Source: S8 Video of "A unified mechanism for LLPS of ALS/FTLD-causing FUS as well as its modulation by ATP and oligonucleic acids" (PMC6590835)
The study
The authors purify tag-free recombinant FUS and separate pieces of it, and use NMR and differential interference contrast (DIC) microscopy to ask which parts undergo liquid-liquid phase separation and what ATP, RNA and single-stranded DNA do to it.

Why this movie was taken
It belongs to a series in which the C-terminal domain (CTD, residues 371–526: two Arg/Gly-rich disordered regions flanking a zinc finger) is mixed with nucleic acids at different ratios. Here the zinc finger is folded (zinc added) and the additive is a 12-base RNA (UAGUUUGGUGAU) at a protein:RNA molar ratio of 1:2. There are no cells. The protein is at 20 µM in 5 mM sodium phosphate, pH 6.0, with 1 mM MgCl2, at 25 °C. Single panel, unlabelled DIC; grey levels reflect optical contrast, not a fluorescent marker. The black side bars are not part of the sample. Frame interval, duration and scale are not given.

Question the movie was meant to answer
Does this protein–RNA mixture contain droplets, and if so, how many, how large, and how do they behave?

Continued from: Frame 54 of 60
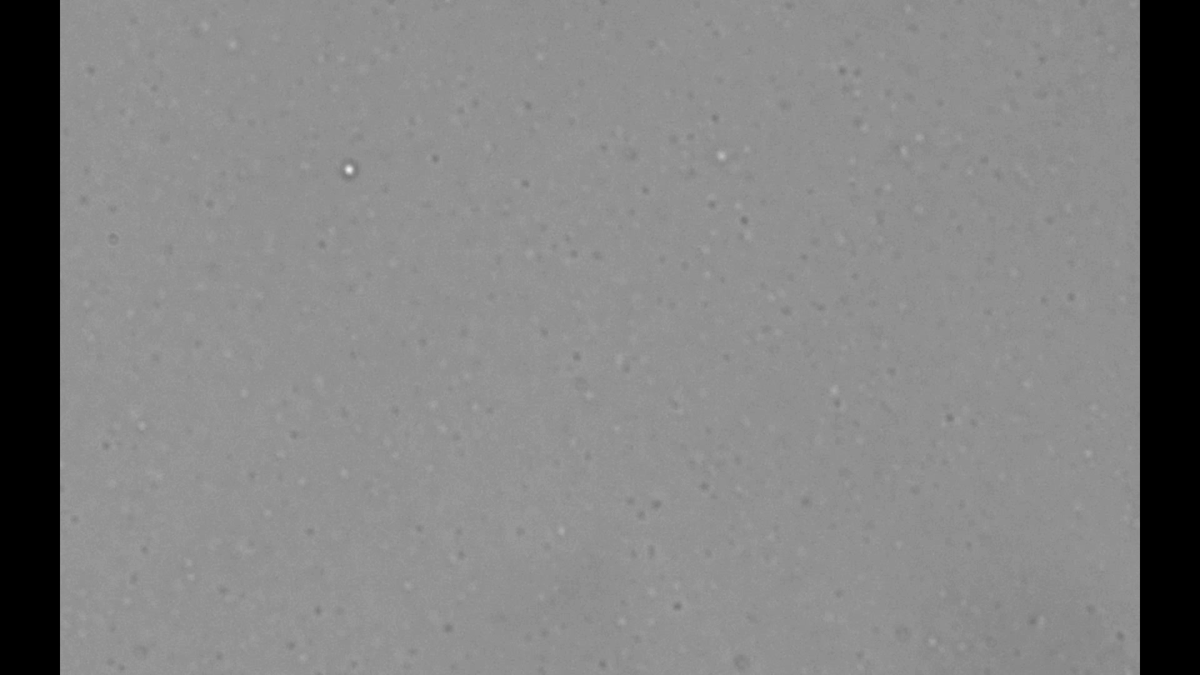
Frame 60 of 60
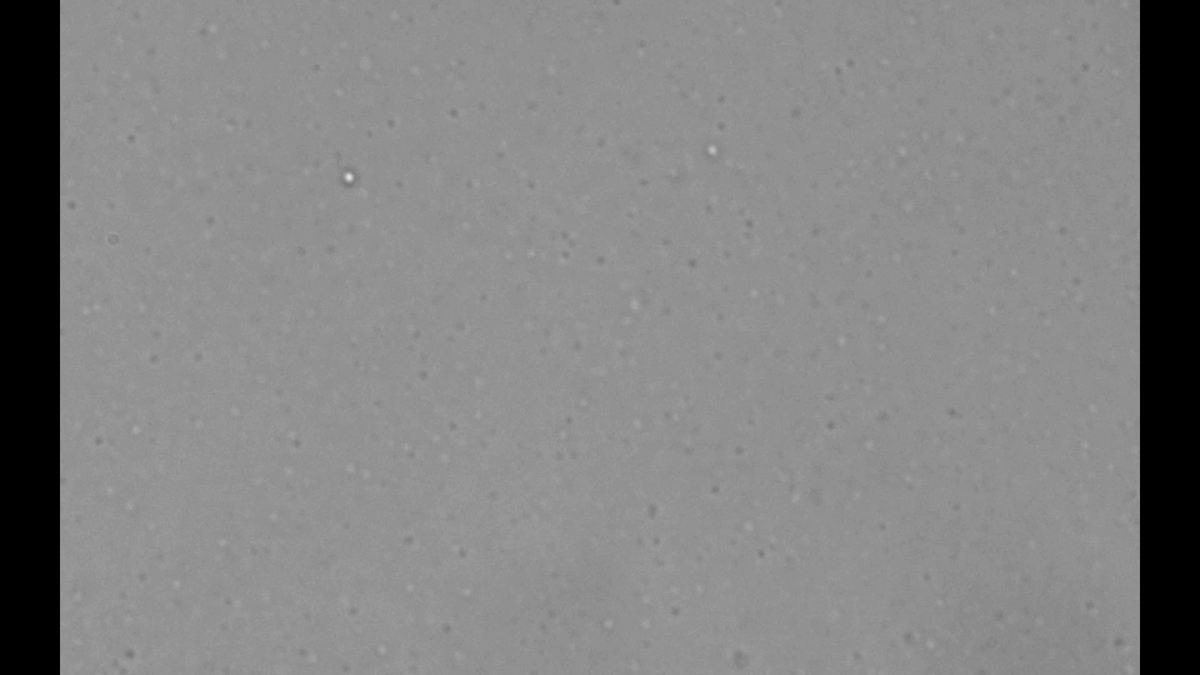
The condensed bodies end the movie as they began it: many, small, separate and diffusing, with no visible fusion and no net change in number or size. The possible encounter right of centre gives no merger. The bright body and its dark neighbour are briefly hard to separate, but by the end two distinct dark bodies lie in that area and neither is enlarged. I cannot match them securely to the original pair.

The most conspicuous body now keeps its bright core and shifts only slightly, while the bright body above the centre sharpens again after its earlier dimming, as expected if each wanders through focus.

So at 1:2, CTD and RNA leave a persistent suspension of small bodies, without large droplets. RNA is in excess by molecule, but two 12-mers bring only about 22 phosphates against 25 Arg and 4 Lys (PMC11048592), partly offset by acidic residues, so a negatively charged surface that limits growth cannot be assumed. Rare collisions explain the lack of coarsening equally well. Other ratios would have to separate these, and liquidity was never tested here.

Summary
The CTD is reported not to phase separate alone; RNA first induces droplets by bridging its Arg and Lys residues, then dissolves them at higher amounts (PMC11346406, PMC11048592). At 1:2, small bodies, probably CTD–RNA condensates, are already present at frame 1, so their formation is not recorded. From frames 1 to 60 they remain separate and jostled by thermal motion, with no visible fusion, coarsening or clearing. Faint bodies move about one body width between successive images and are soon unmatchable. The most conspicuous one moves roughly two-thirds as far, its displacement grows as free diffusion predicts, and it ends about three body widths from its start. It alternates between bright-centred and dark or ring-like states (bright at 18, dark ring at 30 and 48, bright at 60), probably by wandering through focus. Other bodies fade and return in place, one going dim at 18 and sharp again by 26. One dark and bright pair stays within about seven body widths from frame 1 to 38 without merging, which independent diffusion can explain. Other possible encounters (24–48, 54–60) give no recognisable merger. Frame numbers are the only clock, and nearly every image is shown twice, so the 60 frames hold 31 distinct views.

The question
Partly. Condensed bodies are present throughout, about 460–510 detectable per view with no trend (frames 1, 30, 60). Nearly all look about six pixels wide, with no change in mean width. The most conspicuous differs more in contrast than in width. There is no scale, and blur may set this apparent width, so true diameters cannot be given. They diffuse as separate particles, without visible fusion or settling into large drops. In a companion movie the same folded-finger CTD with telomeric DNA at 1:1 forms fewer, clearly larger round droplets, if the magnification is the same. That the bodies here are liquid is my inference: no rounding, fusion or wetting is seen, and without RNA-only or untreated controls to view, small aggregates or contaminants remain possible. Whether 1:2 lies before or after the RNA optimum requires the other ratios.

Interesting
1. The bodies stay small and dispersed through frame 60. Charged surfaces could prevent coalescence, but two 12-mers carry only about 22 phosphates against 29 Arg and Lys, partly offset by acidic residues, so the sign of that charge is unknown. Rare collisions could do the same. Confidence: high that none visibly coarsen, low on cause. Measure zeta potential across RNA ratios, vary salt, and push bodies together with optical tweezers.

2. The most conspicuous body diffuses more slowly than the faint ones, but only modestly, and not every conspicuous body does. It may be larger or slowed by nearby glass; tethering is unlikely because its wandering keeps growing. Confidence: moderate for the difference, low for cause. Track at a known frame rate, compare mean-square displacement with size and height, and repeat on passivated glass.

3. Many similarly tiny bodies also appear in the companion movie with an unfolded zinc finger and the same RNA ratio, so a folded finger seems unnecessary for them; the Arg/Gly-rich regions may suffice. Whether they are droplets at equilibrium, dissolving remnants or solid-like clusters is open. Confidence: moderate for persistence, low for state. Label protein and RNA, measure fluorescence recovery and partitioning, follow size for hours by light scattering, compare adding RNA before or after droplet formation, and use a GGU-mutant RNA as control.

